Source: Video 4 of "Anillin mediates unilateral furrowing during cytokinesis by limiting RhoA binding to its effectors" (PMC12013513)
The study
The authors use the one-cell C. elegans zygote to ask which parts of anillin (ANI-1) matter in cytokinesis. They deplete endogenous ANI-1 by RNAi and express RNAi-resistant, GFP-tagged full-length or partial versions.

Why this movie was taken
It compares cortical myosin II across these versions. Greyscale signal is NMY-2::mKate (non-muscle myosin II); the GFP channel is not shown. Seven embryos, labelled in the first frame. Left column, top to bottom: control (no transgene, no RNAi); then, all with ani-1(RNAi), ANI-1 WT, C-term (RhoA-binding, C2 and PH domains) and Link+C-term (the same plus the disordered linker). Right column, all ani-1(RNAi): no transgene; N-term+Link (myosin- and actin-binding domains plus linker); C-term-RBM (C-term with two mutations designed to disrupt RhoA binding). Single confocal planes at the cell cortex, every 5 s; the clock shows seconds after nuclear envelope breakdown, 105 to 260 s. No scale bar.

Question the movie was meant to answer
How do the level and distribution of cortical myosin II over time compare between embryos with different anillin versions?

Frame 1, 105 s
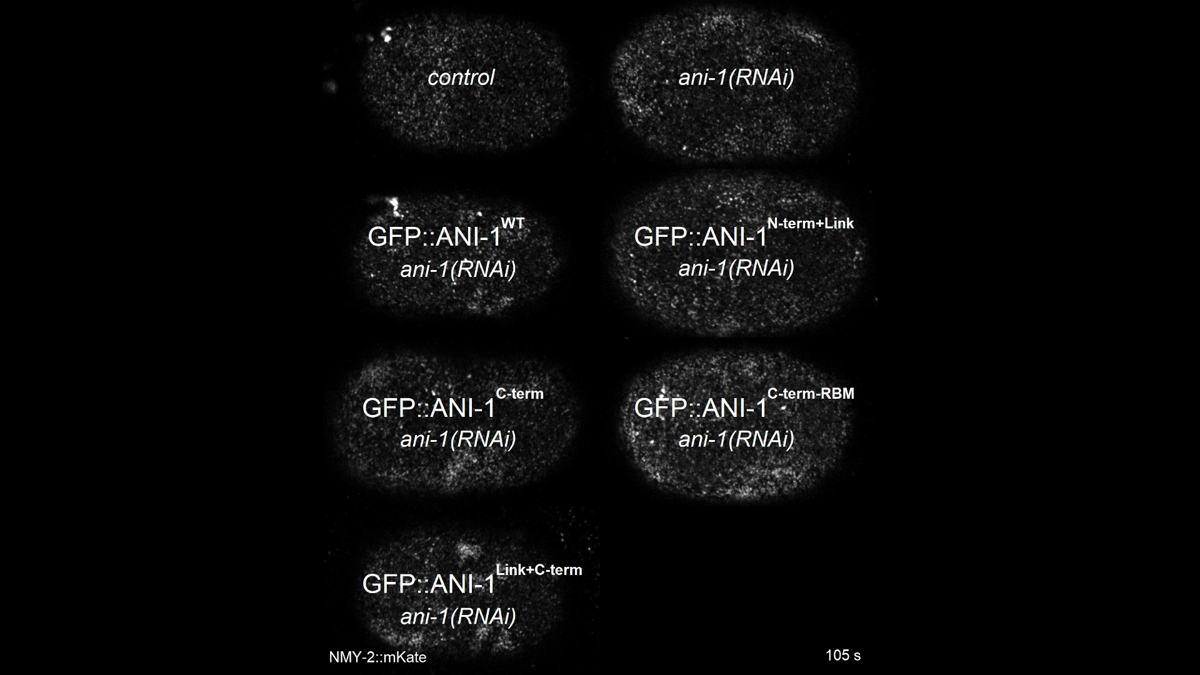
Each one-cell zygote is approaching the moment when it must build a contractile ring. In animal cells generally, once anaphase begins, the spindle directs RhoA activation to the equatorial cortex. Active RhoA turns on Rho kinase, which drives myosin II to assemble and contract, and formin, which builds actin filaments. Anillin is known to link these parts: its N-terminal half binds myosin and actin, while its C-terminal half binds active RhoA, membrane lipids and septins. It could therefore act as a passive scaffold or also feed back on RhoA signalling. Replacing endogenous ANI-1 with fragments tests which of these contacts set how much myosin the cortex gathers and where.

At 105 s after nuclear envelope breakdown the zygotes are probably in metaphase or nearly at anaphase onset. NMY-2 lies in small, scattered puncta, probably myosin filaments or small clusters, and no embryo has an equatorial band or furrow. The cortices are not identical: myosin is denser in the anterior half, most clearly in control and more weakly in ani-1(RNAi) and C-term-RBM, so this bias does not depend on losing ANI-1. Link+C-term already carries a few coarser patches. With one embryo per condition and ring assembly not yet visible, these differences could be residual polarity-phase myosin, embryo-to-embryo variation or the focal plane rather than effects of the anillin versions.

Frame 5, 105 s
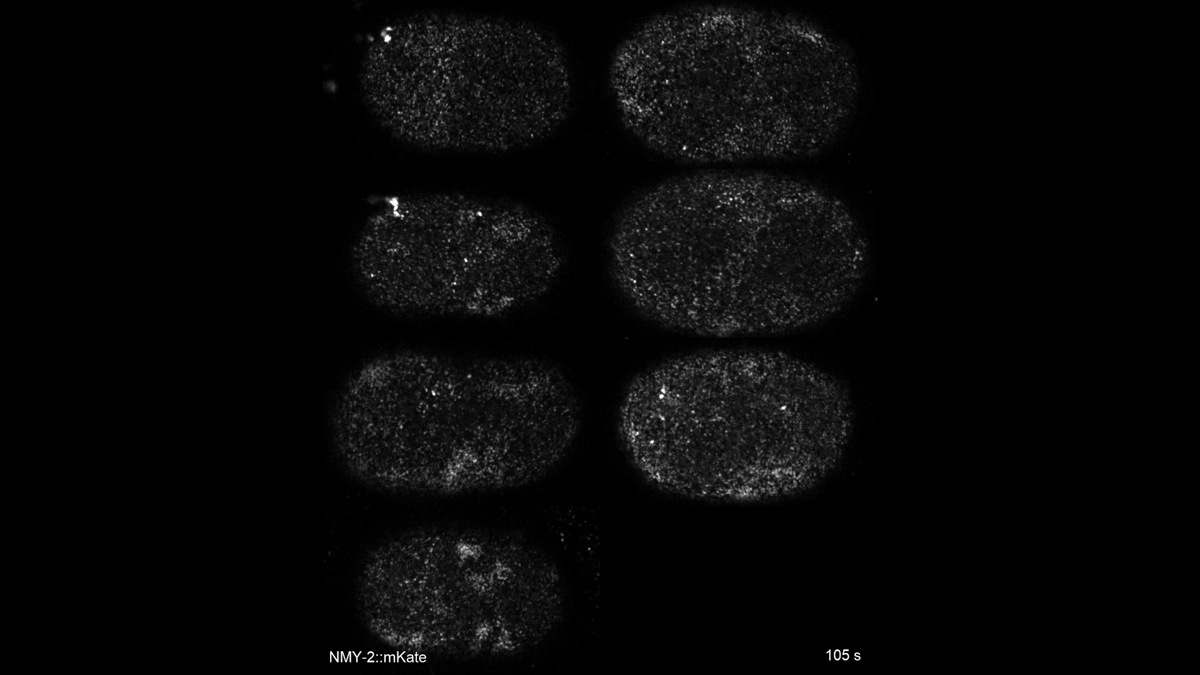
No biological time has passed: the clock still reads 105 s and the NMY-2 puncta have not moved, so this is the same cortical state with the central cortex now unobscured.

The control zygote's denser fine puncta fill its anterior half and stop fairly sharply near mid-length, as expected if they are left from polarity-phase flows, which are known to concentrate actomyosin anteriorly. Link+C-term has several coarse patches, including some in the central cortex, while C-term and WT have fewer, more diffuse ones. Such patches could be local RhoA-driven myosin assembly, but a single time point cannot separate that from leftover clusters or uneven focus. N-term+Link shows at most a faint central enrichment, too weak to call a ring precursor. This is the baseline for judging later myosin recruitment.

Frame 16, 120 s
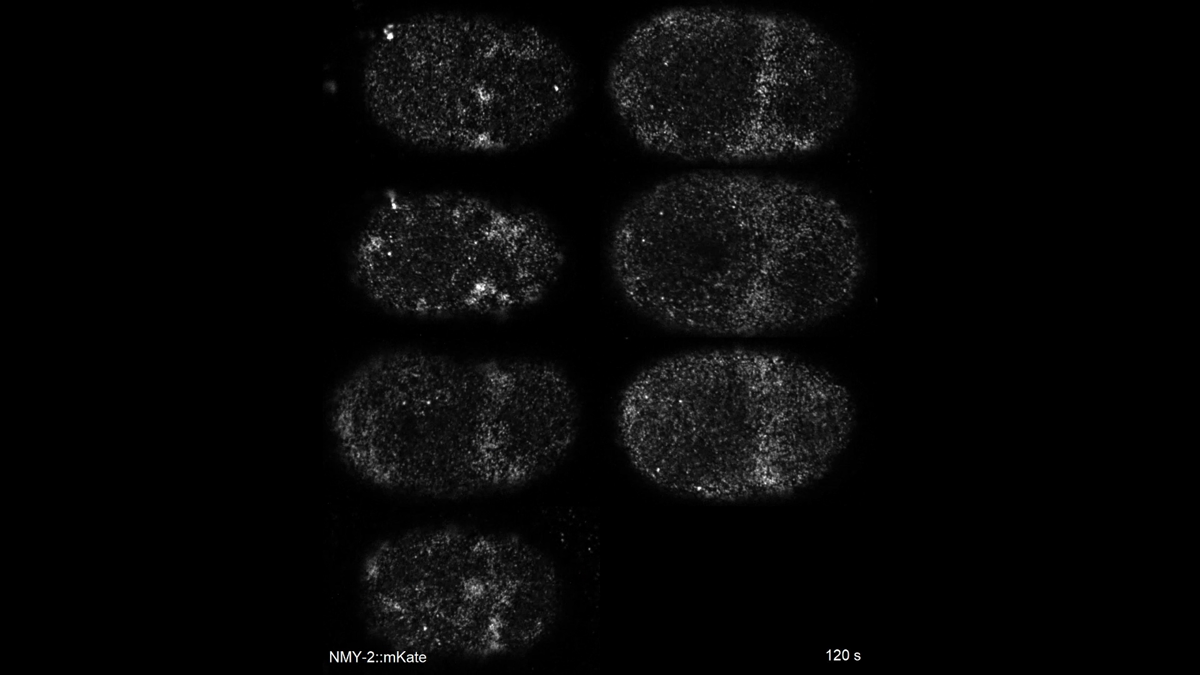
The zygotes have started recruiting myosin II to the equator, so RhoA signalling from the anaphase spindle is probably now active there. NMY-2 becomes enriched slightly past mid-length, toward the presumed posterior, where a displaced spindle would place the division plane. No furrow is visible yet.

What differs most is how the myosin is organised. Control gains compact clusters within about 5 s where little was enriched before, and WT brightens two large patches almost in place, favouring local assembly over flow alone. Link+C-term keeps remodelling its coarse patches. Without ANI-1, fine puncta instead fill a nearly continuous equatorial band; C-term-RBM forms a broader one, and N-term+Link a weaker, diffuse zone. C-term is intermediate: two soft patches extend into a loose band, with myosin also gathering at the anterior.

Equatorial recruitment therefore does not require normal ANI-1 levels, whereas clustering may depend on RhoA binding plus the linker. That remains tentative with one embryo each.

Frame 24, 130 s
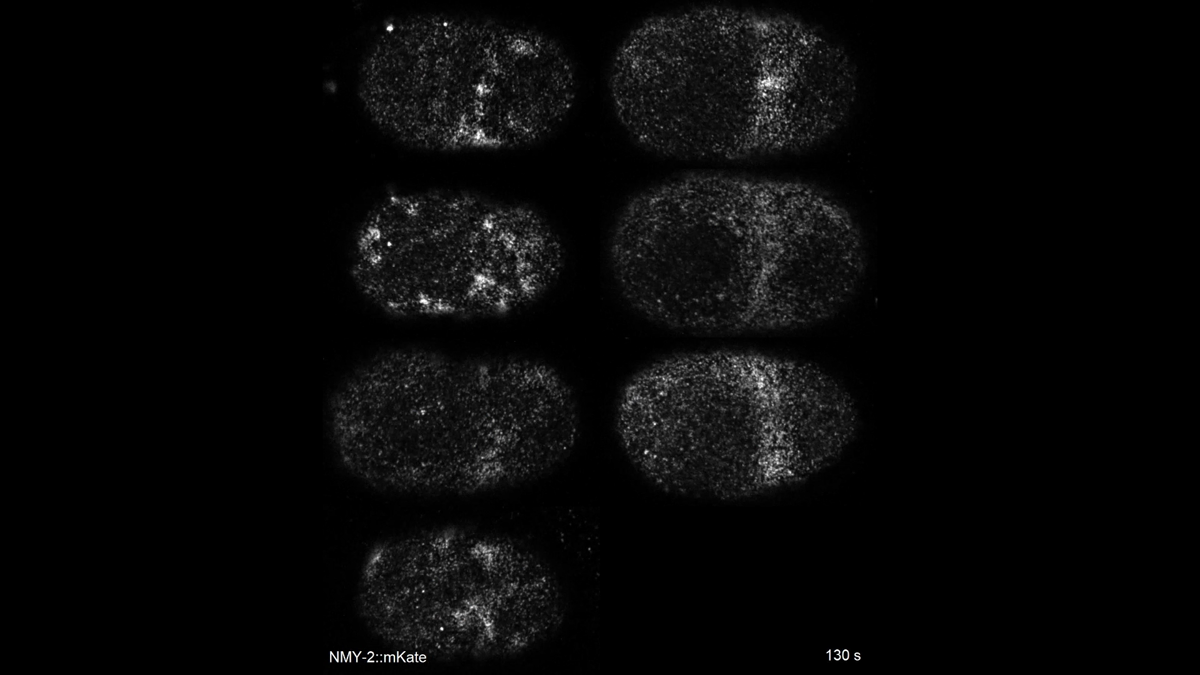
The zygotes are focusing equatorial myosin, but into different architectures, and none has an obvious furrow yet. In control, the compact NMY-2 clusters become linked by a narrow line of myosin across the equator, while a separate patch appears toward the posterior. WT breaks its large patches into brighter, tighter foci, including some at the anterior, so strong clustering is not confined to the division plane. Link+C-term joins its central and lateral patches into an arc, consistent with local assembly plus contraction.

Without ANI-1, the continuous band strengthens and gains a bright focus within 5 to 10 s. Some clustering therefore occurs after ANI-1 depletion, which softens my earlier suggestion that it depends on RhoA binding plus the linker. C-term-RBM also builds a denser band, and N-term+Link draws its diffuse zone into a thin, faint one; both probably combine spindle-directed recruitment with equatorward flow.

A second motion is starting: the cortex creeps sideways, around the long axis, by about 2 to 6% of the cell's width in 5 s, fastest in C-term-RBM. C-term's loss of anterior and some equatorial myosin could therefore combine turnover with cortex leaving the visible face.

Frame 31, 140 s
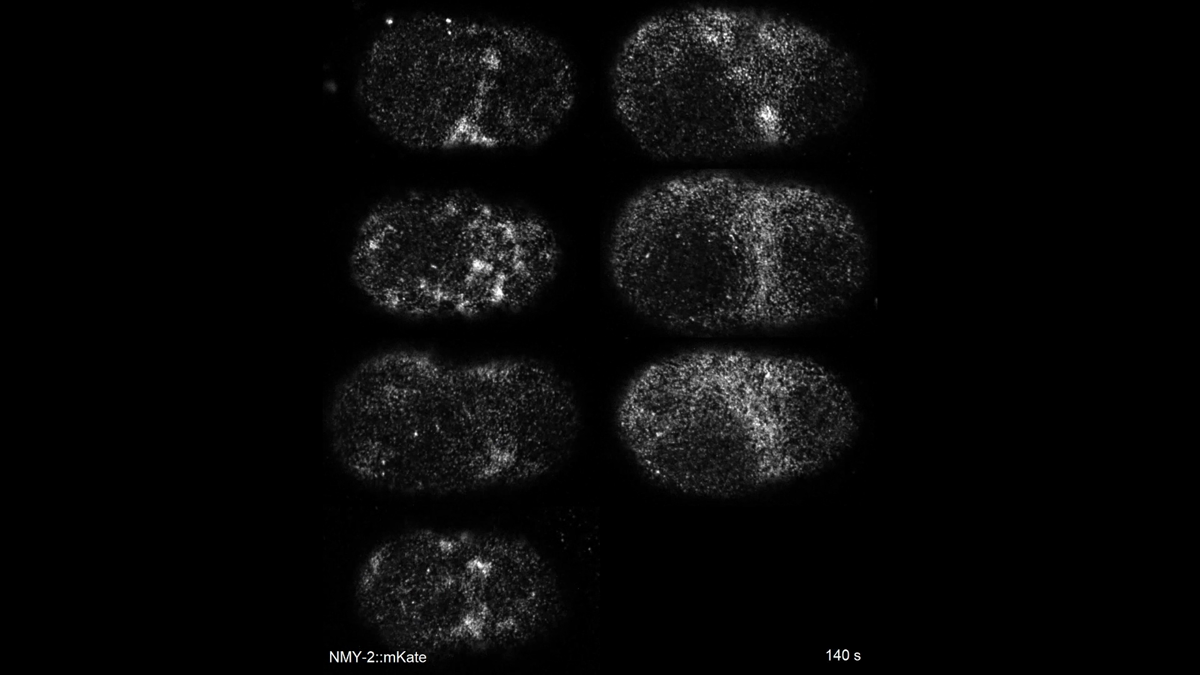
The zygotes concentrate equatorial myosin further while their cortex rotates about the long axis, a motion known in mounted, compressed zygotes (PMC6803361). Equatorial and posterior puncta shift sideways together, by about 8 to 14% of cell width in 5 s without ANI-1 and in C-term-RBM, 5 to 8% in WT, C-term, Link+C-term and N-term+Link, and only about 1% in control.

Rotation accounts for much of what changes. Without ANI-1, the bright NMY-2 focus slides along the equator toward one side, the band behind it breaks up, and myosin spreads over the anterior from the opposite margin. C-term-RBM's band likewise becomes oblique and merges with anterior myosin. C-term keeps one soft lateral patch, and another enters at the trailing margin.

Control barely rotates, so its remodelling is probably local: NMY-2 leaves the central focus and posterior patch and builds up at the two ends of the equatorial line, most strongly at one lateral margin. Link+C-term resolves its arc into two compact equatorial foci, while WT loses much of its anterior signal and keeps strong clusters from the equator into the posterior. N-term+Link strengthens and broadens its band. No embryo has a clear furrow.

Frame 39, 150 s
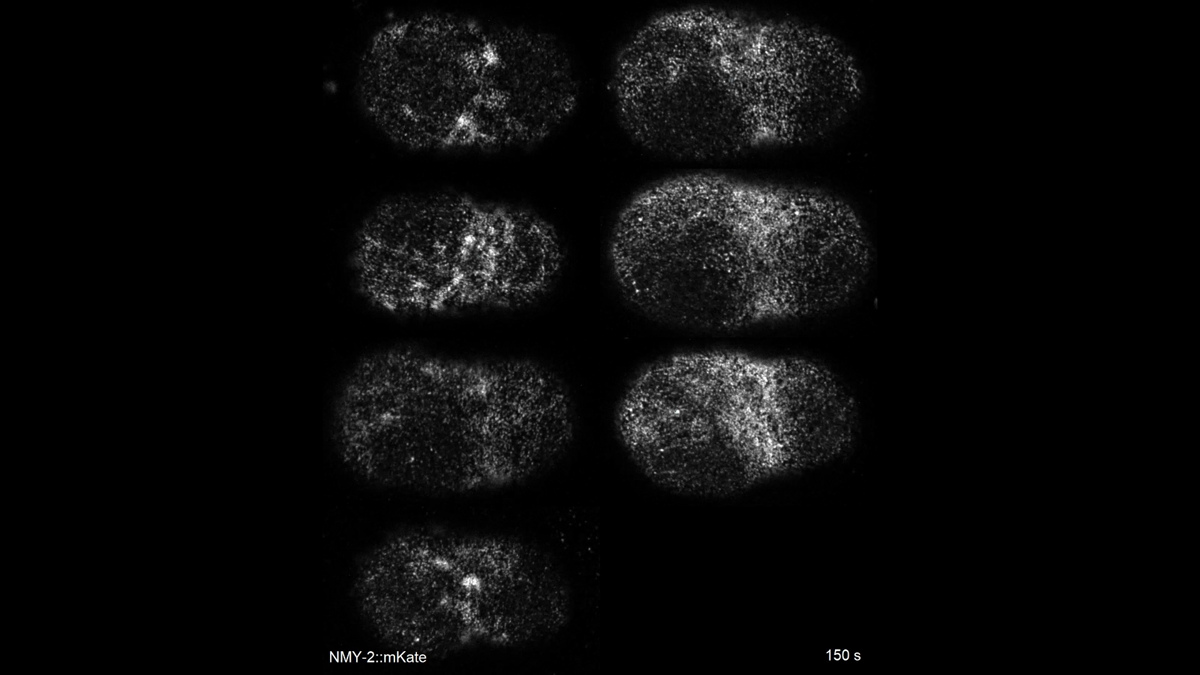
The zygotes keep recruiting equatorial myosin, but rotation is changing which part of each equator faces the objective, so many clusters that seem to form or fade are being carried. In Link+C-term, one very bright NMY-2 focus travels intact toward mid-equator while the opposite one nears the leading margin and thins to a strand. Without ANI-1, the focus reaches the leading margin by 145 s and is largely gone from view by 150 s, leaving a broad band of fine puncta; transport out of the plane is more likely than disassembly. C-term's leading equatorial patch fades at the margin in the same way, whereas its trailing patch moves inward and stays recognisable, so its clusters are not obviously short-lived.

Control still turns slowly, so its changes are more likely local: clusters persist near both margins, the line between them breaks and a new patch appears beside it. WT, turning by up to 13% of its width in 5 s, gathers clusters at the equator and draws them into an oblique, linear array; its outline may be starting to indent. N-term+Link's band widens and loses definition, whereas C-term-RBM's becomes denser, so this embryo recruits abundant myosin despite mutations designed to disrupt RhoA binding.

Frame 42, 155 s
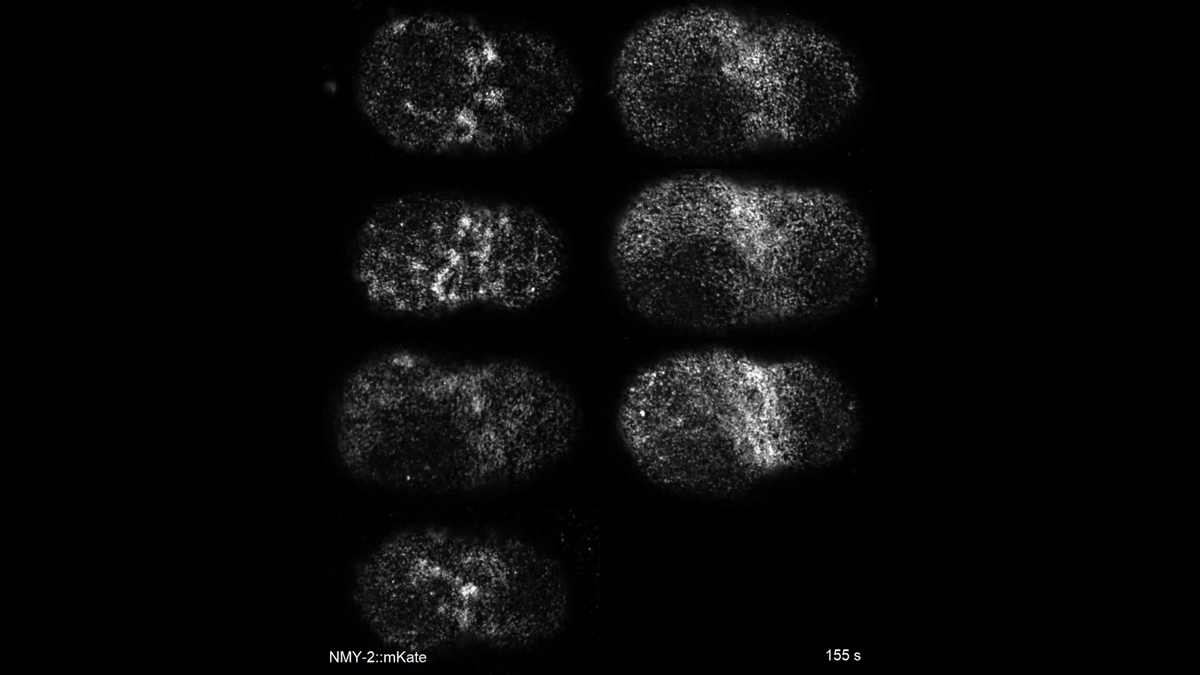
The zygotes are moving from gathering equatorial myosin to pulling on it. Shallow indentations now flank the equator in control, Link+C-term and C-term-RBM, and along one margin in WT, so contractile tension is probably beginning to deform the surface. These are slight, and a single cortical plane shows only part of the outline. Rotation is near its fastest in WT and C-term, at 12 to 15% of cell width in 5 s, while control still turns slowly.

The myosin beneath still differs in organisation. Control keeps its two lateral clusters and strengthens a third between them, making an interrupted equatorial row. WT holds its oblique array and gains a second, roughly parallel line of clusters, while Link+C-term's bright focus moves on across the equator and spreads slightly. C-term-RBM compacts its band of fine puncta into a brighter strip with a sharper posterior edge, as compression by cortical flow would do. Large clusters are thus not obviously needed for early indentation.

Without ANI-1, the band stays broad and punctate. N-term+Link regains definition, mostly toward one margin. C-term's existing patches shift inward with the turning cortex and meet at the equator, and a new anterior patch appears at the trailing margin, probably rotated into view.

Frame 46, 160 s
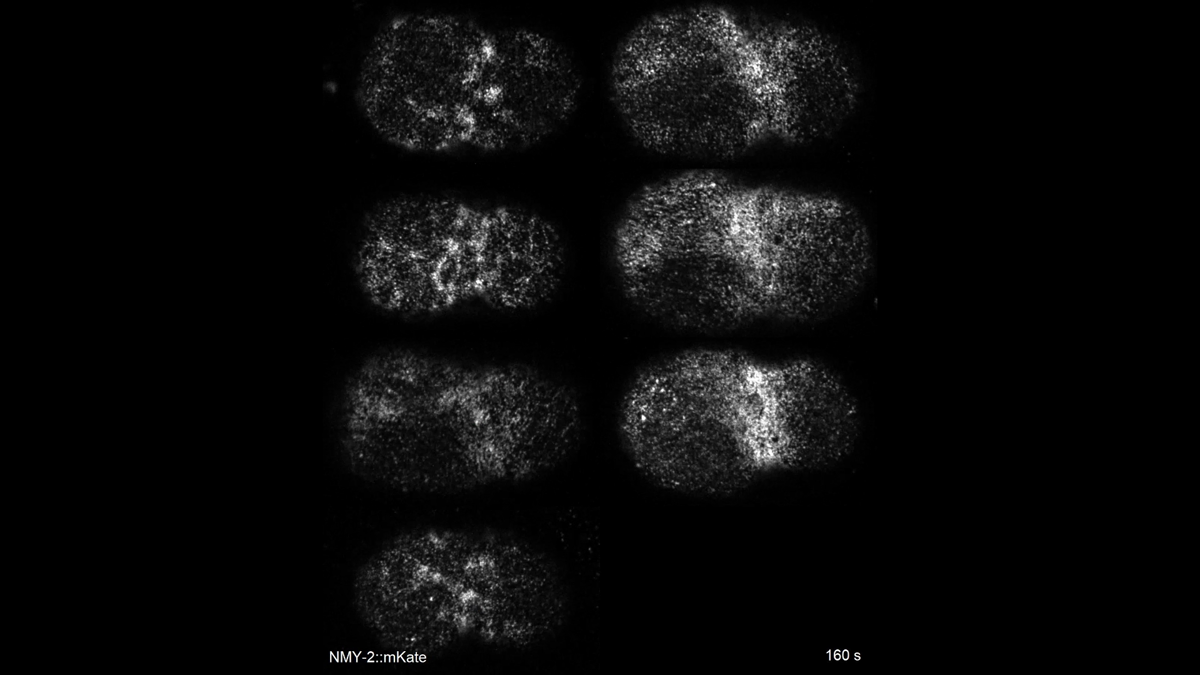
The zygotes are narrowing their equatorial myosin while tension deforms the surface further. Without ANI-1, NMY-2 condenses from a broad punctate zone into a sharper, oblique band, and a notch appears at one of its ends, so early band compaction and indentation can occur in this embryo despite depletion. C-term-RBM's band also tightens and brightens as myosin thins on its anterior side, consistent with cortical flow sweeping puncta into it. N-term+Link strengthens its band too, and its anterior puncta now look drawn out along the long axis. Its cortex is moving mainly across these streaks, by about 11% of cell width in 5 s, so smearing by motion is unlikely to explain them. Myosin is known to line up longitudinally in rotating, compressed zygotes (PMC6803361), so aligned actomyosin is the likelier cause.

Where clusters dominate, rotation keeps redistributing them. WT loosens its oblique array into a loop-like cluster beside a deepening notch, and Link+C-term's bright focus dims as it moves toward the far margin. C-term's anterior patches travel with the cortex, and its equatorial myosin begins to join into an oblique band. Control, turning slowly, keeps its row of foci.

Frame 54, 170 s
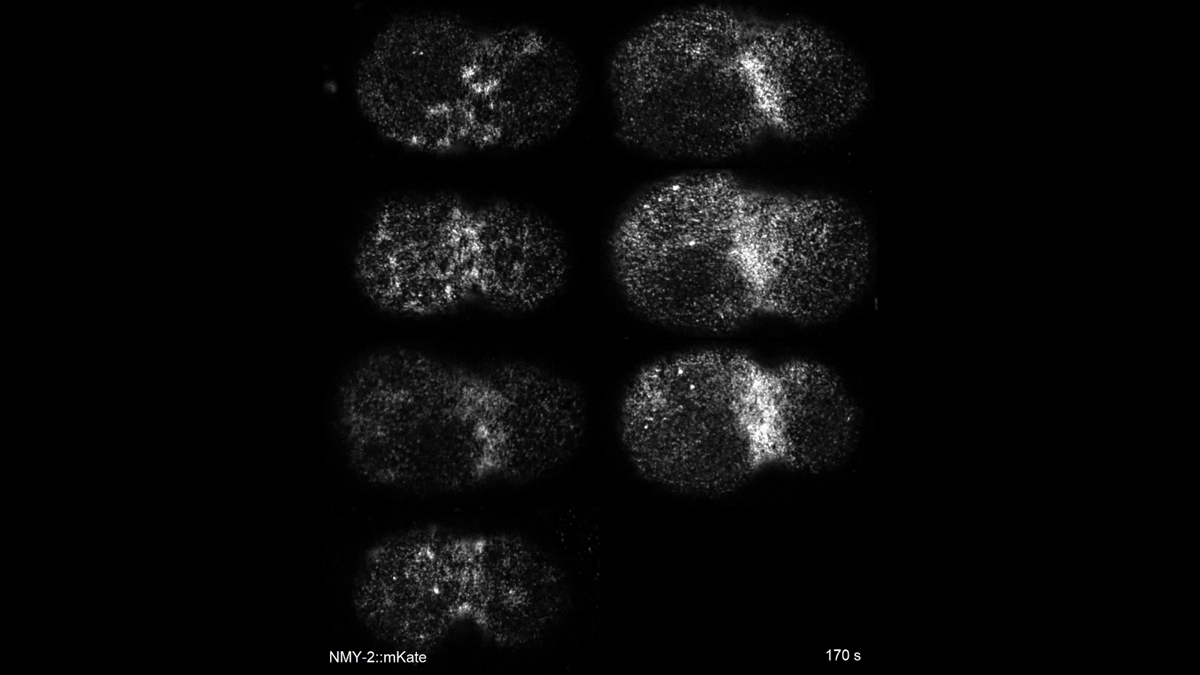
The zygotes have begun furrowing in earnest: equatorial contraction is folding the surface inward, and cortical flow is probably sweeping myosin into the fold. Without ANI-1, NMY-2 tightens within 10 s into a narrow, bright oblique strip as the anterior thins, so depletion has not prevented strong compaction in this embryo. C-term-RBM's band becomes denser and its flanking notches deepen. N-term+Link compacts into a wedge between clearer indentations, and its anterior streaks persist along the long axis. They have now lasted at least 10 s in a turning cortex, which favours real alignment over a momentary artefact.

Link+C-term forms the sharpest notch, on one side, and rotation delivers to that notch the same focus that has been crossing the equator. In wild-type zygotes one-sided ingression is common (PMC10709429), and one plane may exaggerate it. Control keeps several equatorial foci but loses the one at its indenting margin; WT's loop breaks into smaller clusters. C-term's anterior patches thin, and by 170 s its equatorial patches form a rough, oblique band, so myosin initially spread over the anterior did not prevent band formation.

